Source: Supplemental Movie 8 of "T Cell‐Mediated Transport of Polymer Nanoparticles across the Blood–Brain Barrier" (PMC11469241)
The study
The authors couple 200 nm PEG-coated polystyrene nanoparticles to the surface of activated effector/memory CD4+ helper T cells and test whether these cells can carry them across the blood-brain barrier.

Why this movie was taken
It belongs to the live imaging of T cells on a TNF-alpha-stimulated monolayer of primary mouse brain microvascular endothelial cells, a barrier model, under flow. Greyscale is transmitted light (differential interference contrast according to the paper), showing T cells and endothelium; green is the BODIPY fluorescence of the nanoparticles. In the assay, T cells first accumulate for 5 min at low shear (0.2 dyne/cm2), then shear is raised to 1.5 dyne/cm2; where the printed clock falls relative to this is not stated. Single panel; the white arrow gives flow direction (leftwards), and the yellow arrow presumably marks the T cell of interest. Printed clock 00:00 to 30:00 (min:sec), 181 frames, 10 s apart. Scale bar 30 µm.

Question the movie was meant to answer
How does a nanoparticle-carrying T cell behave on the endothelial monolayer under flow, and what happens to its nanoparticles?

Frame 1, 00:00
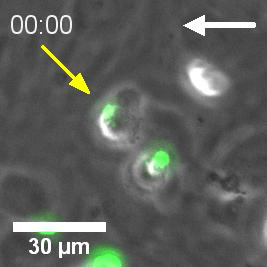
Activated CD4+ T cells are resting on an inflamed model of the blood-brain barrier, some of them carrying nanoparticle cargo. TNF-alpha makes brain endothelium display more ICAM-1 and VCAM-1. In related flow assays, T cells use LFA-1 and VLA-4 to arrest on these ligands, then polarise, crawl and sometimes squeeze through or between endothelial cells. The experiment asks whether particles attached to the T-cell surface disturb this sequence, and whether they stay attached under shear and during passage through the barrier.

The arrowed cell appears already adherent and spread, about 15-20 µm across. It has a bright, raised rim on its downstream side and a flatter, darker remainder; part of it could already lie beneath the endothelium, but one frame cannot settle that. Its BODIPY-labelled particles are gathered at the downstream edge rather than spread evenly. The neighbouring cell holds a compact mass several micrometres wide, which must be many 200 nm particles together. Such clustering probably reflects cortical actin flow sweeping surface cargo toward the uropod, although uneven coupling or prior aggregation would look similar. A third, bright cell upstream shows no detectable particles, so loading varies between cells. Crawling direction and firmness of adhesion cannot yet be judged.

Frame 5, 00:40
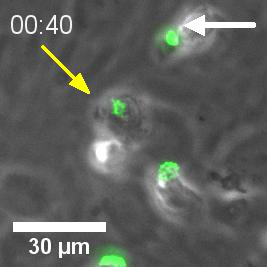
The arrowed T cell has flattened against, or slipped partly beneath, the endothelium. Its bright raised rim persists at 00:10 but is gone by 00:20, leaving a dark, low-contrast body with nearly the same footprint. In T cells generally, this bright-to-dark change accompanies diapedesis, but spreading or a focus shift could mimic it. Its nanoparticles stay with it as a sharper, irregular cluster, probably closer to the focal plane.

The neighbour changes from round to elongated, extending upstream while its particle mass stays at the opposite end. That fits a polarised cell with cargo at its uropod, and supports rearward sweeping by cortical actin. Crawling against flow is known for T cells on inflamed brain endothelium, but here only extension is visible.

Other cells attach less firmly: the bright upstream cell, which I had described as resting, is gone by 00:10, and another beside the arrowed cell appears and leaves within seconds. A loaded newcomer, present from 00:20, holds on and changes shape, so carrying particles does not prevent arrest.

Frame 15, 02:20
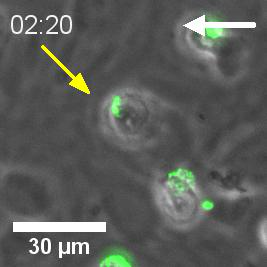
The loaded T cell farthest upstream is probably starting to probe or breach the endothelium. From 01:30 it pushes out a dark, flat lobe on its upstream side, separated by a sharp waist from a bright remainder that still carries the particles. In T cells generally, a dark front with a bright rear marks partial diapedesis, with cargo trailing at the uropod, although a thin lamella on top of the monolayer could look alike. Its particle mass swings about as the cell reorients.

The arrowed cell stays put, dark and flat, which argues against a passing focus shift but still fits either spreading or a sub-endothelial position. Its cargo compacts into a narrow strip at the downstream side. The lower neighbour shortens while its particle mass loosens into a granular patch.

Unattached or weakly held particle clumps also drift past, and one lies against the neighbour at 02:20; their origin, shed or never bound, is unclear. Unloaded bright cells keep arriving and detaching, including the one beside the arrowed cell, gone by 01:00.

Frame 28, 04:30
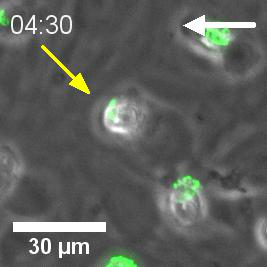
The arrowed T cell has reversed its flattening and is contracting into a thicker body, probably still largely on the endothelium's luminal side. From 03:00 a bright rim returns on its downstream side and strengthens until 04:30, as its main body compacts to roughly 12 µm. The earlier dark, flat phase was therefore probably spreading or reversible probing rather than completed diapedesis, though the bright body could be the rear of a cell already partly beneath the monolayer. The cell's particle strip stays at the downstream edge; it looks fainter at least partly because the brightened body beneath it drowns the overlaid signal, so loss cannot be judged.

The upstream loaded cell briefly reverses its polarity. Its dark upstream lobe has withdrawn by 03:20, when a flat, ringed body lies on its downstream side and the cargo sits at the upstream pole; by 04:20 a broader upstream lobe is out again, while the bright part keeps its cargo. Repeated actin-driven protrusion in search of a permissive site would explain this.

The lower neighbour keeps its granular cargo at one pole, but the clump beside it is gone by 02:30, so it was at most loosely held. No further loose cell drifts through after 03:10, which probably marks the end of the low-shear accumulation phase.

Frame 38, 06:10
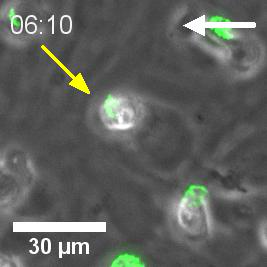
Several T cells are now crawling slowly, and loaded and unloaded cells alike are among them. The lower neighbour has moved about 4 µm obliquely, across the flow and slightly upstream, with its particles at the trailing pole. From 05:20 onward these granules gather into a crescent-shaped cap. This strengthens the case for cargo swept to the uropod. The loaded cell at the downstream edge of view and the unloaded one below it each shift a few micrometres upstream while fixed marks on the monolayer stay still, so this is real displacement against flow.

The arrowed cell does not migrate. It remains compact with a bright rim, probably luminal or only partly engaged beneath the endothelium. Its particle strip broadens into a patch on the same side, so the fainter strip at 04:30 was not lasting loss.

The upstream loaded cell keeps its rounded lobe, which gains internal texture from 05:20. It is perhaps transferring more cell contents into it, while its cargo stays in the opposite part.

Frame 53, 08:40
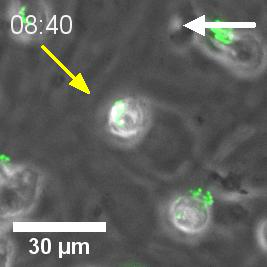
T-cell crawling continues with cargo mostly at the rear, and the arrowed cell now joins in modestly: it rounds up and shifts about 2 µm, mainly upstream, while marks on the endothelium stay put. Its particles remain on its downstream side, so it is probably still luminal or only partly engaged, testing the surface without committing to passage.

The cell at the downstream edge, which I called unloaded, does carry particles: as it advances upstream, a small cluster enters view at its trailing pole. A heavily labelled cell or aggregate gradually leaves view across the flow, too slowly to be drifting freely.

The lower neighbour extends at 07:00, then begins to pulse, alternating every 20-30 s between a bright, rounded state and a dimmer, longer one, and is round at 08:40. Its cap breaks into granules, some over the body and others beyond its visible edge, perhaps on a thin uropod or membrane tether. Pulsatile contraction and lost polarity would relax rearward sweeping; some shedding is possible.

The upstream loaded cell's upstream waist widens as lobe and body merge into one broad outline, favouring spreading over passage through a tight pore. Its other end tapers downstream to a small, dark flat patch about 14 µm from the cargo, so the cell is anchored or probing at both ends.

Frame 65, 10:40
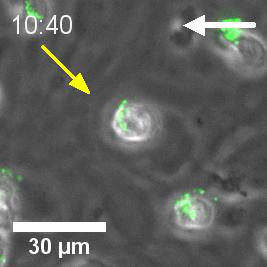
The cargo on the lower neighbour is mobile but held: over tens of seconds its granules shuttle between the cell's edge and its body. They line the edge at 09:00, lie mostly over the body by 09:40, partly return to the edge at 10:00, then gather over the body again. This reversibility argues against the shedding I considered at 08:40. In this rounded, nearly stationary cell, shifting cortical flow or cell rotation probably carries surface-bound particles around; uptake of some is possible but not shown. The few granules still outside its outline may sit on thin membrane extensions.

The arrowed cell creeps another 1-2 µm, upstream and across the flow, dragging a narrow particle strip along its downstream side. It stays bright and compact, so it probably remains luminal.

The upstream loaded cell draws its particle mass about 3 µm upstream toward its flat lobe, as a retracting rear would. The downstream-edge cell turns across the flow: its upstream margin draws back about 5 µm while its trailing cargo is carried 4-5 µm across, so its earlier upstream advance was not sustained but it is still crawling.

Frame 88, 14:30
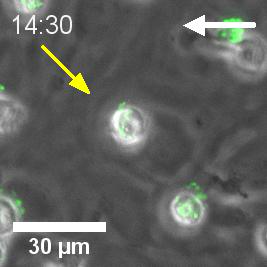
The arrowed T cell is withdrawing its contact with the monolayer rather than committing to passage. It loses the thin skirt on its upstream side by about 12:40 and becomes a rounder, bright body about 11 µm across, so it is probably still luminal. Its particle strip breaks into patches over the body and at its edge; cortical relaxation or cell rotation could explain this.

The lower neighbour keeps pulsing: it is elongated at 12:40, 13:40 and 14:20 and round and bright at 13:20, 14:00 and 14:30, probably through repeated cortical contraction. Its granules now spread over most of its body, while a few remain just beyond its edge. They persist there despite flow, so they are held, perhaps by membrane extensions or the endothelium.

The upstream loaded cell narrows again. A slender strand about 12-15 µm long still joins its body to the dark flat lobe downstream, which shrinks at 14:30; this is either a stretched rear or a second protrusion, possibly tucked under the endothelium. Its cargo sits beside the base of that strand, not along it.

A second loaded cell enters at the downstream edge and advances roughly 8 µm against flow. The one that turned earlier stays below it, rounded, its particles now along its upstream flank.

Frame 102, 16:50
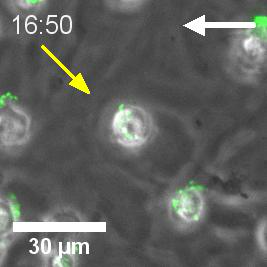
The upstream loaded T cell is withdrawing the slender downstream process seen at 14:30. The process and its dark end are largely gone by 15:40, while the particle mass moves about 9 µm upstream with a bright, thickened knob beside it. Actomyosin contraction of a stretched rear would explain this, although the body itself hardly advances, so retraction of a failed protrusion remains possible. The cargo withstands this rapid remodelling.

The newcomer at the downstream edge shifts a few micrometres across the flow, leaving its granules on a narrowed trailing pole, further support for cargo held at a uropod. A broad, dark-fronted cell also crawls into view across the flow; the loaded bright body behind it is probably its rear, though the scale label hides the connection.

The lower neighbour alternates every 20-40 s between bright and rounded and flatter and irregular, while its granules shuttle between body and edge, suggesting pulsatile cortical contraction without stable polarity. The arrowed cell beside it stays steady, so this pulsing belongs to the cell rather than to flow or focus. It stays in place with its particles retained, still adherent but not visibly committing to passage.

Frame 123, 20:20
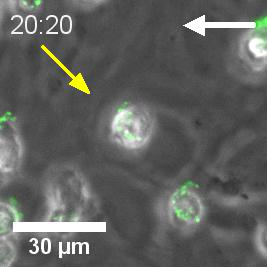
The broad T cell keeps crawling across the flow and draws its loaded rear after it. Its dark, low-contrast front advances about 14 µm, in spurts before 18:40 and after 19:40 with a slower phase between. The particles on the bright rear move in the same direction by a similar distance, pass behind the scale bar, and by 20:20 appear with bright streaks at the back of the broad body, supporting the guess that these were one cell. A dark front with a bright rear could mean that the front is partly beneath the endothelium, but a flat lamella crawling on the luminal surface would look similar, and the bright rear has not been lost. In either case, the cell keeps visible cargo while moving.

The downstream-edge cell elongates and crawls several micrometres the opposite way across the flow, its granules trailing on a narrow pole, again consistent with uropod-held cargo. The arrowed cell and its lower neighbour hardly move and retain their particles; both remain adherent but non-migratory, and the neighbour's pulsing has stopped.

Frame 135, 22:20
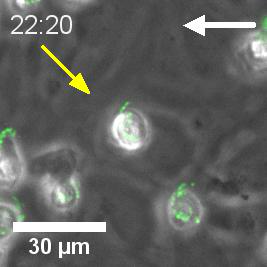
The broad crawling T cell has not completed passage; it is either partway through the endothelium or advancing a flat lamella over it. Its bright rear emerges fully from behind the scale bar as a rounded body about 9 µm wide, still carrying particles. The front makes little progress until about 21:40, then spreads into a dark fan that bends downstream by 22:20. Front and rear each advance roughly 7-8 µm across the flow, so the cell is not yet held at one fixed pore. Actin-driven protrusion followed by rear contraction would explain this, with the cargo kept at the back.

The downstream-edge cell crawls about 5 µm the opposite way, particles on its narrowed trailing pole. The arrowed cell stays round and bright, but some particles now line up beyond its edge, probably along a thin membrane extension or retraction fibre. They remain there despite flow, so they are tethered.

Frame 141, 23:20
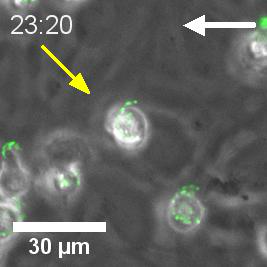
The broad crawling T cell is steering as well as advancing. It withdraws the downstream-bent part of its dark fan, where a bright fold thickens around 22:50 and then fades, while a rounded lobe grows across the flow. Front and rear each gain about 4-5 µm. The bright, particle-bearing rear keeps its narrow junction with the front but has not disappeared. Because that junction travels with the cell, a flat lamella crawling over the monolayer now seems somewhat likelier than passage through one pore, though the endothelial pore itself could deform or move.

The downstream-edge cell crawls about 4 µm the opposite way, its granules still capping a thin trailing pole, so cargo and uropod move together.

The arrowed cell stays bright and adherent and pushes out a small bulge on its downstream side. Its row of outlying particles curves toward upstream instead of streaming with the flow, so it is probably anchored to the endothelium or along a membrane fold, rather than hanging on a free tether. The lower neighbour keeps its cargo with little movement.

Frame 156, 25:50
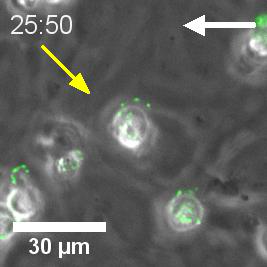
The broad crawling T cell keeps migrating by feeling sideways and then correcting. Its dark front pushes a lobe downstream by 24:10, withdraws it by 24:40, then broadens that way again before retracting by 25:50 with a bright fold, like the earlier one. Front and rear still gain about 4-5 µm across the flow. The bright rear, with its cargo, keeps following without vanishing, so a flat lamella on the luminal side remains somewhat likelier than diapedesis.

The downstream-edge cell crawls 8-9 µm the opposite way, its body thickening while particles cap the trailing pole.

The upstream loaded cell pulses, almost losing its flat lobe at 24:10 and again at 24:40 but spreading it at 24:30 and 25:00, so this is fast, reversible probing without passage.

The arrowed cell swaps its downstream bulge for an upstream skirt without travelling far, and its shape has begun to fluctuate from frame to frame. Its outlying particles spread into separate spots along its border at 25:20, draw into a tight arc at 25:40 and spread again at 25:50, which favours attachment to a thin, moving membrane margin over washed-off debris.

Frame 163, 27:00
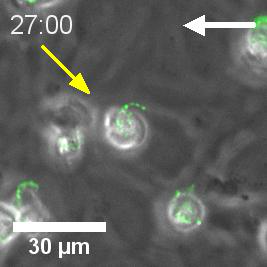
The broad crawling T cell finishes another cycle of lateral probing and then moves straight on. The bright fold marking its withdrawn downstream lobe fades by 26:40, and a rounded dark front remains behind a narrow neck. The loaded rear follows about 6 µm across the flow, roughly 5 µm/min, a normal T-cell crawling speed. Front and rear advance together, so I still favour crawling on the luminal side, although the neck alone could pass for partial diapedesis.

The downstream-edge cell crawls about 5 µm the opposite way, and its particles form an almost continuous arc around the tip of its drawn-out tail, outlining the uropod membrane.

The arrowed cell switches within 10-30 s between a bright, rounded state and a flatter, skirted one, shifting only 1-2 µm, probably through pulsatile cortical contraction. Its outlying particles spread out when it flattens and draw into a tighter arc when it rounds up, further evidence that they ride its membrane margin.

The upstream loaded cell's bright, particle-bearing body occupies much of its former flat lobe, again suggesting reversible spreading.

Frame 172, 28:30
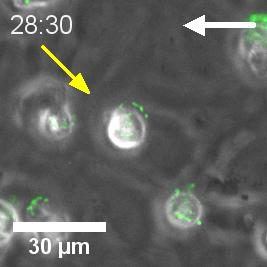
The broad crawling T cell is turning partly downstream as it migrates. By 27:40 its dark front has pushed a lobe to that side, and by 28:30 it is a fan reaching roughly 7-8 µm further both downstream and across the flow. Unlike the earlier side lobes, this one has not yet been withdrawn. The bright, loaded rear follows by about 8 µm, and the fan now curves around its downstream flank. Its steady travel suits luminal crawling behind a lamella, but a rear being drawn into a cell partly under the endothelium would look similar.

The downstream-edge cell advances about 5 µm the opposite way; its particle arc shortens into a compact hook as the tail tip draws in, with no obvious loss of cargo.

The arrowed cell flattens and widens at 28:20, then is round and bright 10 s later, too quickly reversed for passage. Its outlying particles stay on its margin. The upstream loaded cell dims and shows a textured lobe again, while its lower neighbour barely changes.

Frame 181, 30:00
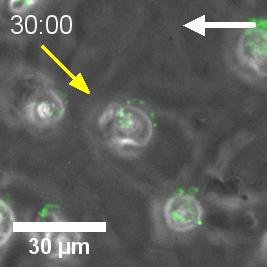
The arrowed T cell pulses to the end of the movie, still without demonstrable passage. It is dim and wide at 28:40, round and bright at 29:00, flat at 29:10, round at 29:20, spread by 29:40, round and bright again at 29:50, and flattened to about 17 µm at 30:00, leaving bright folds over its downstream side. Each spreading so far reversed within 10-20 s, which fits pulsatile cortical contraction and is too fast for passage and return; the last frame merely catches another flat phase. Its outlying particles fan outward with the upstream margin when it flattens, as membrane-held cargo would, while the rest stay clustered over the body.

The broad crawling cell draws in some of its downstream fan around 29:00-29:20, then sends a faint front obliquely downstream. Its loaded rear rounds up and follows by about 5 µm, still visible, so crawling remains likelier than completed passage.

The downstream-edge cell's particle hook follows its body, shifting about 4 µm, mostly upstream. The upstream loaded cell keeps its cargo over a textured, spread body, and the lower neighbour barely changes. Across 30 minutes, these cells adhere, remodel and crawl under flow with particles still on them. The arrowed cell's and neighbour's signal ends at less than half its early level, which bleaching, focus or some loss could explain; transport across the barrier is not shown here.

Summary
T cells probably hold onto inflamed brain endothelium through integrins (LFA-1 and VLA-4 in related assays), while actin protrusion and myosin contraction drive probing and crawling. Loose cells stop drifting through after 03:10, probably as low-shear accumulation ends. At 00:00 the arrowed cell is already adherent and loaded. It flattens by 00:20, contracts from 03:00, stays mostly round until about 23:00, then spreads and rounds ever more strongly, flipping within 10-20 s up to 30:00, only about 4 µm from its start. The lower neighbour forms a particle cap by 06:10, then pulses in place from about 07:30 to 17:00 while its granules redistribute. The two cells pulse at different times, so this is cell behaviour rather than a flow or focus effect. The upstream loaded cell extends and withdraws lobes throughout, including a strand to a dark flat lobe downstream, withdrawn by 15:40.

Two loaded cells crawl persistently later. From 16:50 to 30:00 the broad cell travels roughly 50 µm across the flow (3-4 µm/min), and the downstream-edge cell about 37 µm, mostly the opposite way. Particles stay mainly at their rears, probably swept there by cortical flow.

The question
This movie answers partly. Loaded T cells resist flow, probe, polarise and crawl (06:10, 16:50, 23:20), so carrying particles does not abolish these behaviours. In this field's usual scheme, moving less than one cell diameter counts as probing (PMC6460670), which describes the arrowed cell. Particles remain with all followed cells while in view, rearranging between clusters, caps and scattered granules. Some loss cannot be excluded: displayed signal falls to about a third on the arrowed cell and 40% on the neighbour, but is nearly steady on the downstream-edge cell (16:50-27:00). Bleaching, focus and the bright bodies beneath also affect it, and loose clumps drift past around 02:20.

Completed passage is not shown. In a companion movie of the same assay, a loaded cell's bright body vanishes within about a minute and it stays dark, its particles left behind as it moves away. The arrowed cell's flattening instead reverses repeatedly, last at 29:50. The broad cell's dark front and bright rear (23:20) could mean partial diapedesis, but luminal crawling is likelier. Apparently unloaded cells in two companion movies also stay round and in place, so failing to migrate is not specific to carriers. Without counts or depth information, neither normal efficiency nor transport across the barrier can be judged.

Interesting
1. Particle position follows cell polarity: granules cap the rear of crawling cells (23:20) but scatter over round, stationary ones (16:50). Surface cargo may report cortical flow. Fairly sure of the pattern, less of the cause. Test: image F-actin and a uropod marker with particles, then disrupt F-actin and, separately, inhibit myosin II, since capping of an active ezrin in T cells needs F-actin but not myosin II (PMC3619129); a surface-quenching assay would exclude uptake.

2. Particles sit just outside the visible outline of both stationary cells (23:20, 30:00), and those of the arrowed cell move with its spreading. Thin membrane margins or retraction fibres could hold them, with possible loss there. Moderately sure; a channel offset could exaggerate the gap. Test: membrane dye, registration beads and confocal stacks.

3. Two neighbouring cells crawl in opposite directions across the same flow (16:50-30:00). Local endothelial cues or internal polarity may outweigh shear. Movement is clear, but two cells prove little. Test: track many cells with labelled junctions and ICAM-1, and reverse the flow.

